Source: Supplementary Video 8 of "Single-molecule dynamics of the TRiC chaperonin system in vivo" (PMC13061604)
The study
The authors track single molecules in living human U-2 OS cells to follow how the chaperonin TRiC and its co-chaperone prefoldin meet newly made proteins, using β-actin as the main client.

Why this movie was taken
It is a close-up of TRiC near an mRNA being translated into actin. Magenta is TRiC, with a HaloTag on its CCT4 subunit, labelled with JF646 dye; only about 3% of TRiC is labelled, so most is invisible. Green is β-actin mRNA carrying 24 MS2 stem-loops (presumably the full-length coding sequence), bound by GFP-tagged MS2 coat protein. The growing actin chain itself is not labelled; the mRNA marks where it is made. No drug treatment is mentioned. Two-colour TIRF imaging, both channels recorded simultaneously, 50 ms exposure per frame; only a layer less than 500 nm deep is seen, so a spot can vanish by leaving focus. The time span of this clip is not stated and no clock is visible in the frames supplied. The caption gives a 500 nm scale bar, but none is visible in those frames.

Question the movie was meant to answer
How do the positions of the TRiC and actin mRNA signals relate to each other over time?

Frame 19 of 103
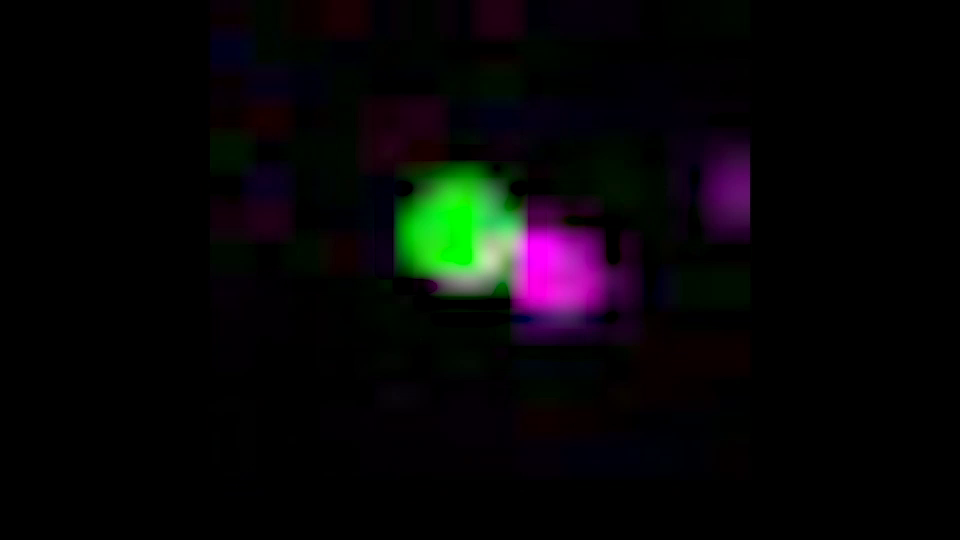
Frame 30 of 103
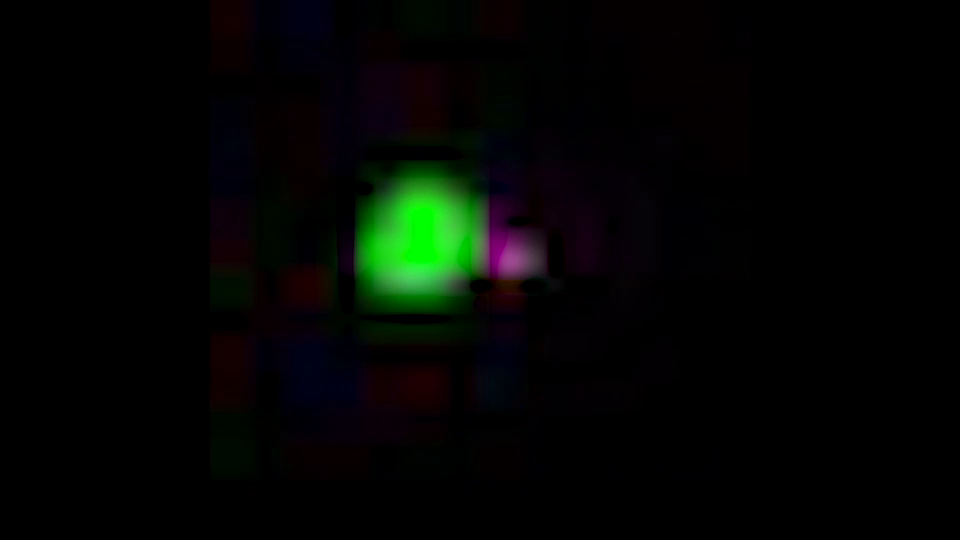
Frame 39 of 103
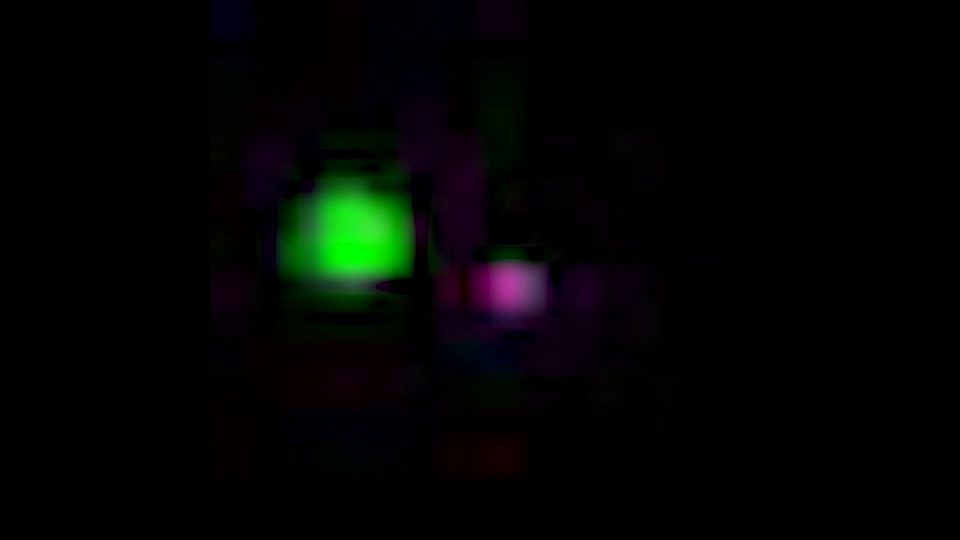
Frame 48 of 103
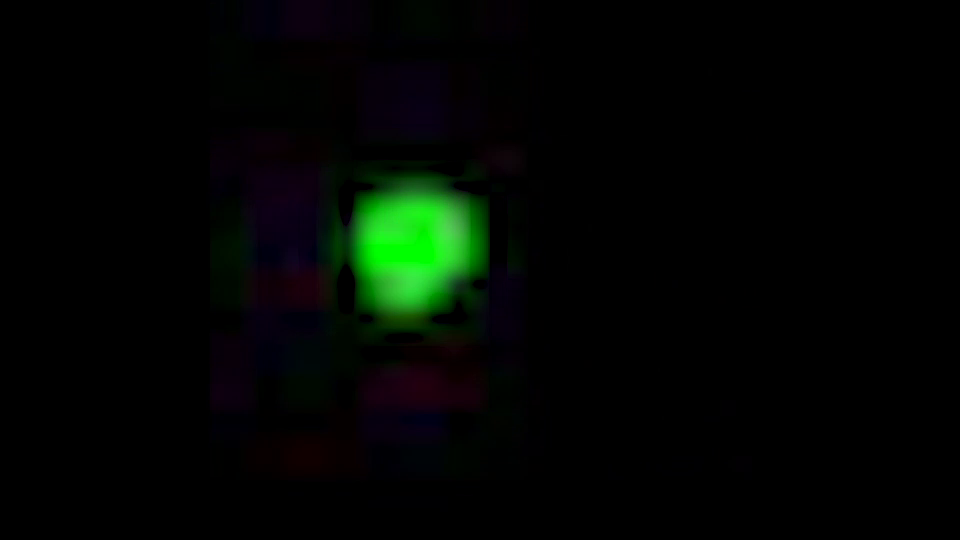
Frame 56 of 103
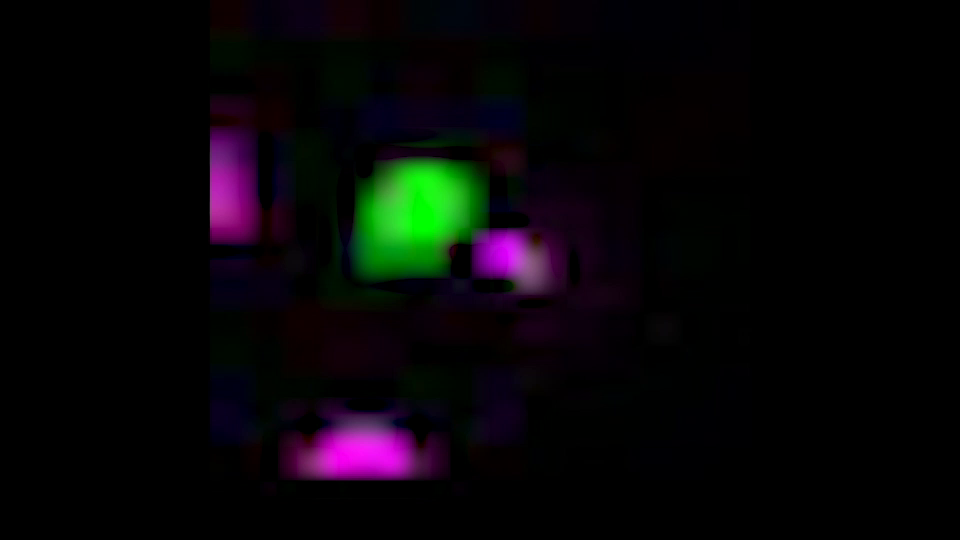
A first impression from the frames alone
TRiC seems to return to a fixed place in the cell, not to a place that moves with the actin mRNA. Seen by eye across the sampled frames: the flanking CCT4 spot reappears at nearly the same place in the view (12, 19, 27, 33, 35, 41, 59, 60, 62, 70, 73, 76, 79, 103). Most of these positions fall within about half an mRNA spot width. Meanwhile the mRNA moves by roughly one spot width, away by about 38-47 and back by 86-103. The widening gap at 33-41 and the renewed touch at 103 therefore come mostly from the mRNA moving. Established: a short nascent-chain tether should make TRiC follow the mRNA. Inference: TRiC may be held by something stationary beside the mRNA, such as another ribosome or polysome, an unlabelled client, cytoskeleton or membrane, which the mRNA approaches and leaves. A less biological reading is one immobile, blinking JF646 molecule stuck at the coverslip. A steady hot pixel is unlikely because the signal varies and disappears. Compression block edges could also pin the apparent position, so raw data are needed. This would change the reading of the notes, which treat the flank as a property of the mRNA.

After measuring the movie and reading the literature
Off-duty TRiC sits still while the mRNA drifts
In one stretch of under a second of one clip, the protein-folding machine TRiC reappears at about the same spot while an actin mRNA drifts about half a micrometre away, but it is not held there for the whole clip, and the paper already reports that unbound TRiC near its client is mostly stationary.

TRiC helps newly made actin to fold. Here a labelled TRiC touches an actin mRNA, separates and touches it again. The first reader proposed that TRiC returns to a fixed place in the cell while the mRNA comes and goes.

First, what is missing. I had no raw data, no free-HaloTag or dye-only control, and no proof that the spot is one molecule. The test over the whole off period gave no advantage to the cell frame (48 against 49 px).

One part holds: 1 separation, in 1 of 4 close-ups. Between file frames 24 and 41 the mRNA moves ~0.5 um left while TRiC stays in a narrower range; its scatter is 24 px in the cell frame and 49 px relative to the mRNA (n=15). Over the clip the two positions and their steps are uncorrelated. In synthetic movies put through two rounds of lossy compression, a TRiC tied to the mRNA gives r of at least 0.96, so a tether would have shown. In that stretch the widening gap comes mostly from the mRNA.

A fixed site for the whole clip fails. The site is empty for 11 successive indices (~0.55 s), occupied in 13 of the next 17, then in only 6 of 21 during the second contact, when magenta lies mainly under the mRNA. In the second flanking stretch the mRNA hardly moves and the two scatters are equal. Overall scatter is two to four times that of a simulated fixed emitter. Lower scatter in the cell frame is also expected for any two objects moving independently. Magenta peaks recur at nearly identical pixels near a compression edge, so exact sameness should not be trusted.

The other close-ups give 0 of 3 clear repeats: in V7 and V10 the client moves too little, and V9 shows no fixed site and one segment where TRiC follows its client.

The paper already reports the biology: 80% of off-state TRiC in the co-translational case is stationary, at distances up to ~1.5 um, perhaps retained by weak contacts with translation machinery or other chaperones. A referee asked whether such zones move with ribosomes; the authors proposed polysome hubs. Cryo-tomography shows no obvious membrane anchor for TRiC clusters. I did not open Extended Data Fig. 4.

What is seen is independent motion in one separation; what holds TRiC is untested. Left as new: in this example the mRNA does most of the moving, and the published stills skip a gap in which the flank spot is missing. I score it as already in the source paper, with an overstated extension.

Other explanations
1) Different labelled TRiCs visiting in turn, chance included (about 40%; overlaps with the above). For: 0.55 s gap, very different blob sizes, passers-by merging with the flank at indices 52-61, dense TRiC. In V3 a >=1 s stationary TRiC lies within 0.7 um of 7.0% of mRNA tracks and 3.3% of shifted ones (no error estimate, bleed not excluded). Against: return to nearly the same place.
2) One stuck, blinking JF646 emitter (about 10%). For: early recurrence. Against: magenta lies mainly under the mRNA in 62-82 and comes from the left at the start (x ~140 to 280), though those may be other molecules. Dye controls not available.
3) Compression pinning as the whole cause (about 10%). For: kinks near x~526 and y~277, magenta peaks repeatedly at (329-331, 249-254). Against: a simulated tethered spot is still recovered. The real encoding is unknown and the simulation assumes 8 px jitter.
4) Short nascent-chain tether to this mRNA throughout (under 5%): separation reaches ~160 px, ~0.7 um, without correlation; paper's mean mRNA-chain distance is ~70 nm.

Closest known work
Nearest: PMC13061604 (source, opened): same claim as a population result (80% of off-state TRiC-Co stationary). Left as new: only that in one separation of this clip the mRNA, not TRiC, does most of the moving.
PMC11754096 (opened, passages): closed TRiC clusters in human cells, no discernible organelle or membrane association, ~37% close to actin filaments (could be chance), polysomes argued against as primary organisers. Static data, no tracking.
PMC4764586 (opened, passages): beta-actin mRNA with ribosomes moves slower and more corralled; no chaperone in the passages read.
PMC10312499 (not opened, abstract opening only): polysome collapse raises mesoscale particle diffusivity.

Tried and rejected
Whole-clip fixed site: rejected by occupancy and by the off-period and second-contact scatter. Tether to the mRNA: rejected by lack of correlation plus codec control. Codec pinning as sole cause: disfavoured, not excluded. The subset with TRiC x>=290 (24 against 44 px, n=36) is circular and not used. Site-based r is unreliable at n~15: the simulated fixed spot gave r from -0.53 to 0.50. V3 enrichment: 52% of stationary TRiC within 0.25 um of an mRNA against 3% shifted, but bleed or compression can cause that; beyond 0.25 um there is no excess (about 6% against 18%). Not used as support. Faint magenta under the mRNA in the gap (y ~276-287) lies near the y~277 kink; it may be ringing or may be TRiC that followed the mRNA, which would count against the finding.

